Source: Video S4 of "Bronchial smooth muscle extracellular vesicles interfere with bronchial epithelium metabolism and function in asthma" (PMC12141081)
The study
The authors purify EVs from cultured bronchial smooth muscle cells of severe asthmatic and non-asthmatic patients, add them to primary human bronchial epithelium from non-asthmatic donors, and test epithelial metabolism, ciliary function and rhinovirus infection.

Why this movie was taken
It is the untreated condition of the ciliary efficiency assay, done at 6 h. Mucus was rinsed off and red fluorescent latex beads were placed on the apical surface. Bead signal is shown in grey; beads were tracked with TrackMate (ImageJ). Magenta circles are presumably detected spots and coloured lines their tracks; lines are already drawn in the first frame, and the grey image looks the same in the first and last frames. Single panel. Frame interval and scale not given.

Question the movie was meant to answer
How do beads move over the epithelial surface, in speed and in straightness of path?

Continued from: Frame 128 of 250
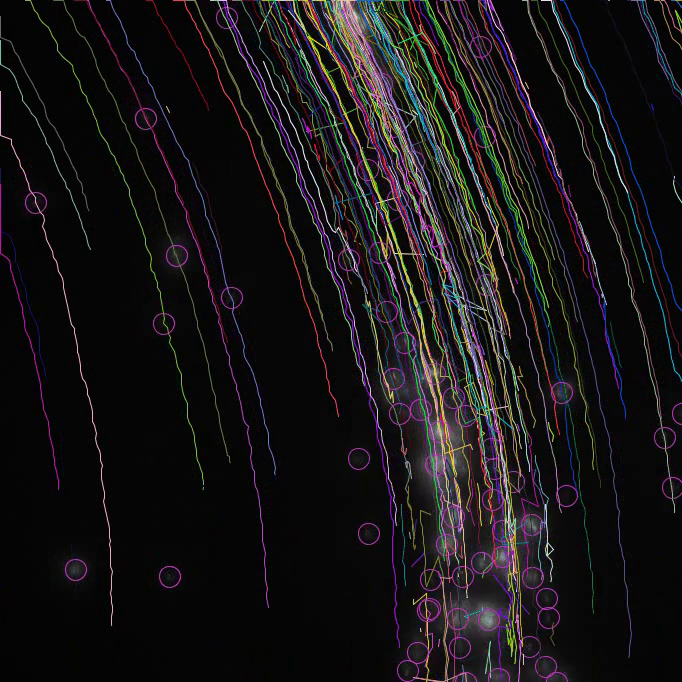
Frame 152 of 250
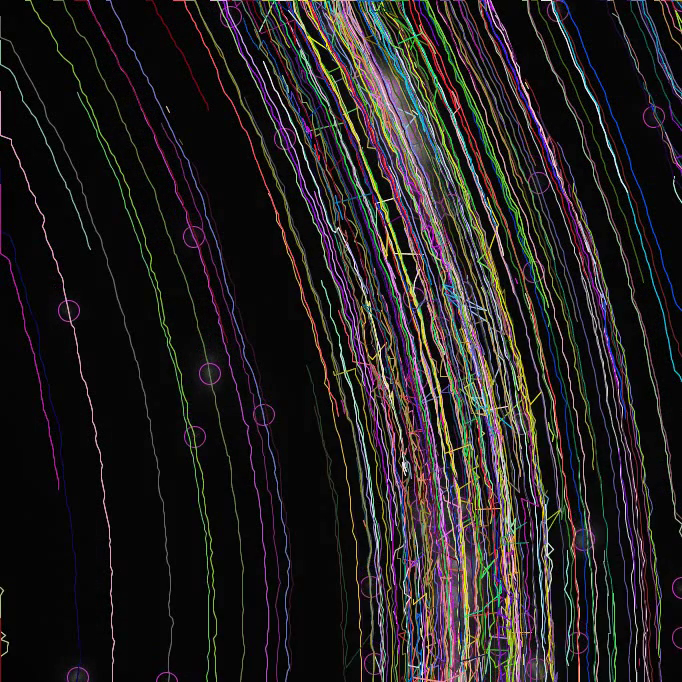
The cilia keep carrying the fluid around the arc at an unchanged pace: the innermost bead covers equal distances throughout the interval and still goes about 30% less far than the fastest outer beads, as broad circulation predicts.

The inner trio tempers my frame 125 reading. Averaged over neighbouring frames, the gap between its rear and leading inner beads shortens by only 2–3%, while the leading inner bead and the outer one move apart by about 5%, and the triangle turns by about 1–4°. The trio is thus widened across the flow and slightly shortened along it, as expected where the inner paths spread and the fluid slows on its way. Rigid rotation is therefore an approximation. Beat directions that fan out slightly, or gently weakening drive, could cause this, and detection wobble probably adds to it.

An elongated dense load enters the main stream upstream as earlier clumps leave, so bead supply continues in pulses while transport stays steady. It could be packed beads or a residual mucus strand. The fuller tracks are again an overlay change.

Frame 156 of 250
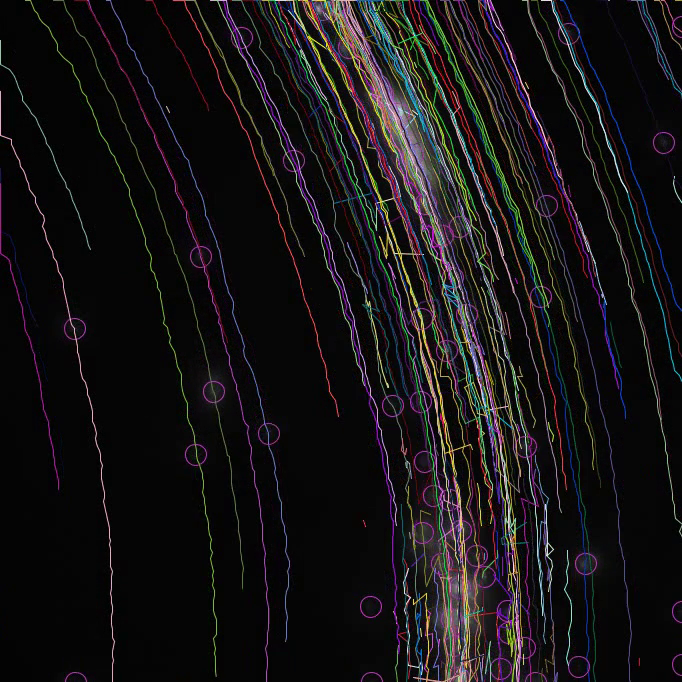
The cilia keep the fluid moving around the arc with no visible change: isolated beads advance evenly, and the innermost still goes about 30% less far than the fastest outer ones. The elongated load upstream keeps its long axis along the flow and advances, as far as its diffuse edges show, about as much as nearby single beads. The cilia therefore appear to carry it freely, whether it is packed beads or a residual mucus strand.

The inner trio shows no further shortening of the gap between its rear and leading inner beads. The small changes in its shape are near detection error over so few frames, so they neither support nor exclude further stretching across the flow.

The drawn tracks thin, refill and thin again while beads keep moving, so this is only overlay. The thinned view shows single beads and small clusters trailing the downstream load, again a patchy supply within steady transport.

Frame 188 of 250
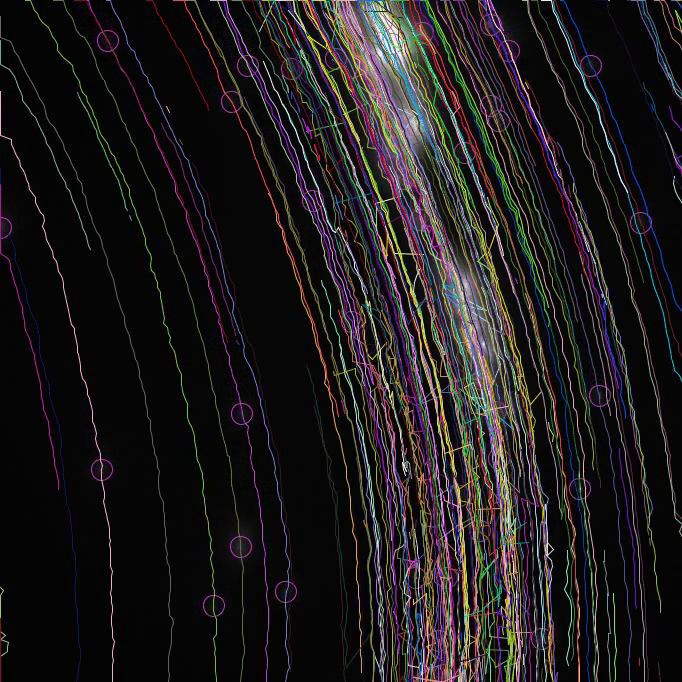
The cilia hold the same steady transport while bead supply again changes. The innermost bead covers equal distances throughout and still goes about 30% less far than the fastest outer beads.

The elongated load travels well down the stream at a pace between those of the inner and outer single beads, its axis along the flow and its length not obviously changed. Over this longer stretch it shows no sign of tethering or strong shear, which fits free carriage but cannot tell packed beads from a residual mucus strand. A brighter load follows upstream, while the downstream stream, though crowded with tracks, is nearly clear of bright clumps.

The inner trio turns by about 6–9° with the bend, supporting rotation again. The rear bead keeps its spacing from the leading inner bead and closes by about 5% on the outer one, a change small enough for detection wobble or slightly uneven drive to explain.

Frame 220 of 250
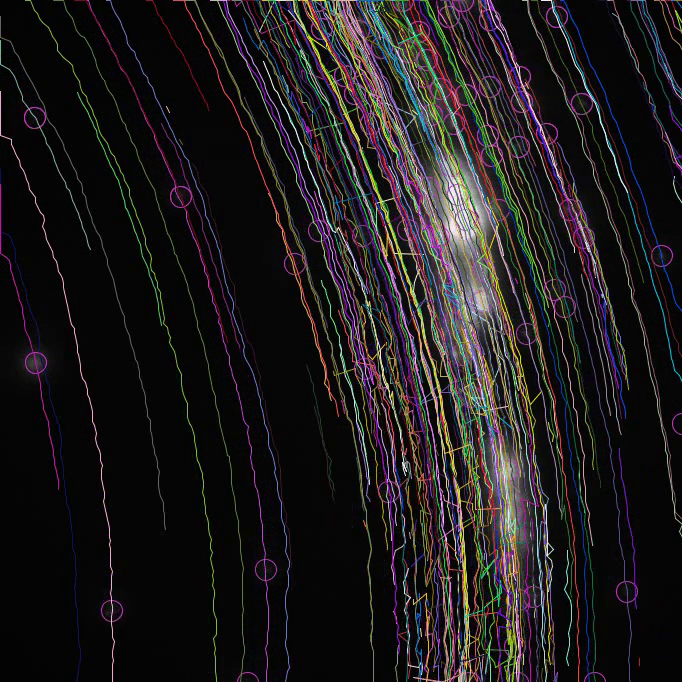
The cilia keep driving the fluid around the arc with no abrupt change, while a newly entered bead allows a comparison over a much longer time. This bead follows almost the same path as the first innermost bead, which passed between frames 53 and 85, yet its steps on the same stretch are about 5–6% shorter. Transport there has probably eased slightly, too gradually to show within any one interval. Its broad glow could mean a cluster or a position out of focus, so its height above the cilia may contribute. It covers about the same distance as the later innermost bead, now farther downstream on a slightly outer path where the fluid has already slowed, and roughly 30% less than the fastest outer beads.

The brighter load moves fully into the stream with its leading focus, and the two keep nearly the same spacing. The elongated load ahead also stays aligned with the flow and moves at about its neighbours' pace, so both show free carriage without marked stretching. Many separate detections now follow the bright load on its outer side, consistent with another pulse of bead supply, while the inner trio leaves downstream.

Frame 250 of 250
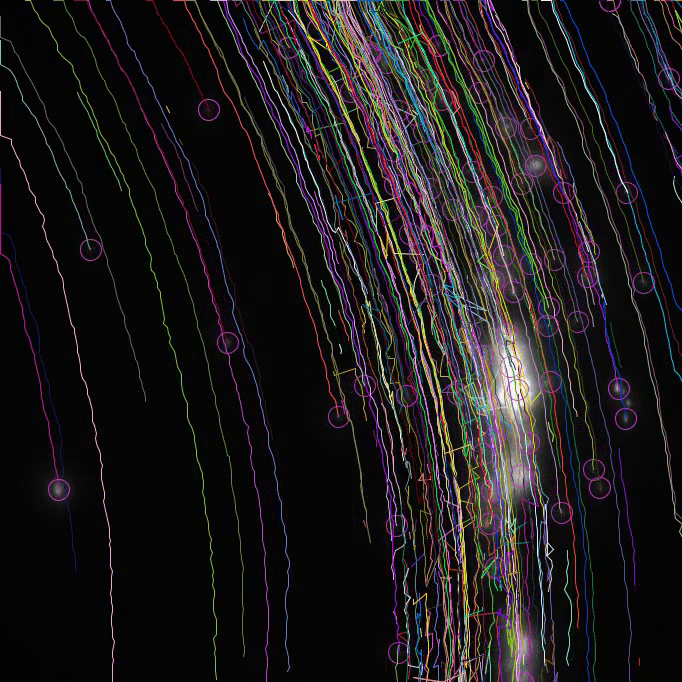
The cilia end the recording still driving the fluid smoothly, but at a pace about 4–5% below that at the start. Beads that followed nearly the same paths early and late show this decline in the main stream and, more weakly, outside it. Fading ciliary drive, cooling or a change in fluid depth could cause it, and the beads cannot tell these apart.

The fluid still turns nearly as a rigid sheet. Three widely separated sparse beads on the inner side, including the innermost one, give a larger test than the earlier trio: the sides of their triangle change by only about 2% while it turns about 6–8° with the bend. A shared mucus strand could hardly span such distances. Travel rises smoothly outward, from the innermost bead to the outer beads that go nearly half as far again, as this turning predicts.

The bright load and its leading focus advance equally as the elongated load starts to leave and another small bright focus follows, so supply stays pulsed.

Many ciliated cells with gradually turning beat directions probably sustain this flow without EVs. The bend of about 25° shortens net displacement by only about 1%, so curvature barely lowers straightness here.

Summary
In this bronchial epithelium, multiciliated cells beat motile cilia that push the apical fluid, and the beads report that transport. Cilia and cells are not visible, so the drive is inferred. By frame 4 the direction was clear: beads moved along one shallow arc, and none was seen to stall or reverse through frame 250. Crossing the view took roughly 105–150 frames. From frame 85 it was clear that speed rises smoothly outward; the innermost beads covered about 30% less distance than the fastest outer ones. Along the flow, outer beads kept their speed, whereas sparse inner beads slowed by about 7% as their paths spread apart by 5–11%, as expected for a sheet of nearly constant depth (frames 102 and 103). Bead triangles turned with the arc while nearly keeping their shape (frames 103–128 and 220–250), with slight widening across the flow around frame 152. Together these point to broad, nearly rigid rotation of the fluid, probably sustained by many cells with gradually turning beat directions. Beads arrived in pulses: a file and clumps by frame 35, an elongated load at frame 152 and a brighter one by frame 188. Pace showed no sudden change but fell by about 4–5% over the recording.

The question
Partly answered. Beads move steadily, all in one direction, at similar but graded speeds. Frames 103 to 128 show this best: inner beads, the trio and outer beads all advance, with the outermost going farthest. Paths are nearly straight where beads are sparse (frames 53, 103 and 250): the bend of about 25° shortens net displacement by only about 1%, and localisation wobble lowers straightness by about another 1%. Bead mix-ups in the crowded stream (frame 104) probably matter more for the drawn tracks. Absolute speed and beat frequency cannot be obtained without scale and frame interval, and any EV effect needs the matched movies.

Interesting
1. The speed gradient and the path curvature both place the rotation centre roughly one and a half to two view-widths beyond the inner edge of the view. In other washed human bronchial cultures beads also circled, mucus often turned like a rigid body, and cilia beneath such swirls were aligned in circles (PMC5799192). Culture-scale alignment of beating is therefore likely here. I am fairly confident of the rotation, less of its cause: with no tissue visible, residual swirl or movement of the insert remains possible. Test by imaging the whole insert, mapping beat direction at high speed, and arresting the cilia.

2. No bead visibly sticks to the surface or pauses, although a companion bead movie of the same study does show spots that stay in place. In other washed cultures, beads stayed immobile over areas without ciliated cells (PMC5799192). Here beads may ride above the cilia, cilia may cover the whole view, or rinsing may have left little adhesive mucus. I am moderately confident, since faint stuck beads could be hidden under the tracks. Test with confocal bead height measurements and with cilia and mucin staining.

3. Dense loads stay elongated along the flow while keeping pace with neighbours. They could be residual mucus threads or simply bead files held on shared streamlines by low shear. I am unsure which. Test with labelled MUC5AC and MUC5B, or mucolytic treatment.

4. The slight decline in pace appears on nearly identical paths early and late, so it is not just a change in which beads are tracked. Slower beating, cooling, or draining of residual swirl could each cause it. Test by recording beat frequency and bead speed together for longer at controlled temperature.

